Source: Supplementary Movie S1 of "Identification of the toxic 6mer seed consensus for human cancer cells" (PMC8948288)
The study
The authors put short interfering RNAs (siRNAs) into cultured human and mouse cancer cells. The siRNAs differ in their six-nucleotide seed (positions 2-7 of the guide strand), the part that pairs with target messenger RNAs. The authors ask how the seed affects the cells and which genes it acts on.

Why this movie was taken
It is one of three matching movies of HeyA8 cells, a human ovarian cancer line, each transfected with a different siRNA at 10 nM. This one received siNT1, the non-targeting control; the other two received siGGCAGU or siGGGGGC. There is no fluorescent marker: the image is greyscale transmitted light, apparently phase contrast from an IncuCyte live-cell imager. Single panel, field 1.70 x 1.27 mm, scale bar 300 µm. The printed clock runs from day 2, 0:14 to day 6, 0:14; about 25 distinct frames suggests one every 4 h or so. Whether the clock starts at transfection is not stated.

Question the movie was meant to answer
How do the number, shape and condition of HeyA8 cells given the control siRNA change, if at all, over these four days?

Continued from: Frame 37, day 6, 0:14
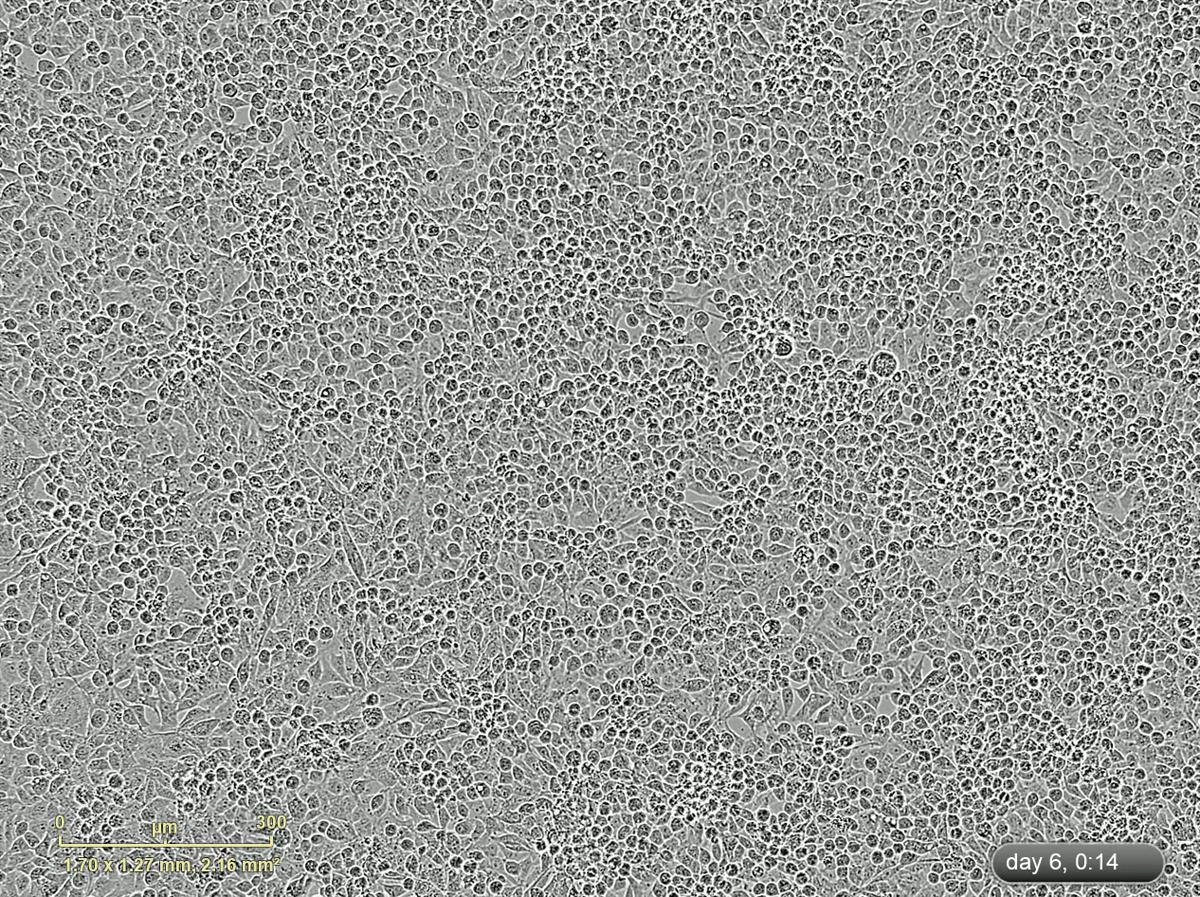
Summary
HeyA8 cells spread by gripping the substrate, round up to divide and respread as daughters, so growth depends first on free surface. The loaded control guide should have no intended target. The series opens on day 0 with barely spread cells; by day 2, 0:14 they had roughly quadrupled, and were flattened and subconfluent, with a few giant flat cells among them. Through day 3 they divided and migrated into the gaps, forming transient aligned streams, and by day 4, 0:14 the sheet was almost closed. Round cells at changing sites, some with metaphase-like bars or in tight pairs, showed that division continued. From about day 4, 12:14 round cells became much more frequent, probably because crowded interphase cells could not spread as well as because of mitosis. From day 4, 16:14 cells piled into heaps. Small heaps and rosettes often came and went within 4 to 8 h, but the main heap kept its site to the end, more than a day, while its outline tightened, split and rejoined. Contractile pull among weakly held cells, acting where crowding is greatest, probably drives this. By day 6, 0:14 the culture was dense, rounded and partly multilayered.

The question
The movie answers clearly for number and shape, and partly for condition. Automated counts give about 100 cells at day 0, 400 at day 2, 0:14 and over 3,000 resolvable outlines at day 6, 0:14; late values are approximate because cells overlap. Shape shifts from broad and polygonal to smaller, often spindle-shaped outlines, then to many round, heaped cells (day 4, 20:14 onward). Condition looks good: dead clumps stay local and no large areas clear. The matching movies start with similar cell numbers but never close their sheets. The siGGCAGU culture stays sparse, with round, granular and fragmented cells accumulating. The siGGGGGC field becomes mostly dead remnants by day 3, although a patch of flat cells spreads in from one corner after that. Against these, siNT1 behaves as a permissive control. Death inside heaps and late division rates remain unresolved, and without an untransfected culture mild effects of transfection or siNT1 cannot be excluded.

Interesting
First, small heaps and rosettes turn over within hours while the main heap holds its place for over a day, suggesting that actomyosin tension competes with weak adhesion at a spot fixed by crowding. I am confident of the behaviour but only moderately of the cause. Blebbistatin or ROCK inhibition, with imaging every few minutes and a membrane label, would test it. A brief, local loss of focus above the heap (day 5, 4:14) suggests the sheet may lift there; focal stacks would show it.

Second, cells keep dividing after the sheet closes, suggesting weak contact inhibition, perhaps with YAP still active. Continued division is fairly certain through day 4; later, rounding obscures it. EdU, phospho-histone H3 and YAP staining at set densities would separate cycling from crowded cells, and a caspase reporter would reveal death in heaps.

Third, giant flat cells vary in fate: one drew in, was heaped over by neighbours and was lost from view, while others stayed spread or became indistinct under crowding. One was already very large at the first scan, so it was unlikely to have been made by the siRNA. Separately, a few very large granular round cells stayed rounded for about 8 to 12 h (day 3 and day 5), too long for ordinary mitosis; one collapsed into a granular clump. They may be polyploid cells failing in mitosis, or simply dying. My confidence is low to moderate. H2B-reporter tracking and DNA content, with untransfected cells alongside, would test ploidy and fate.

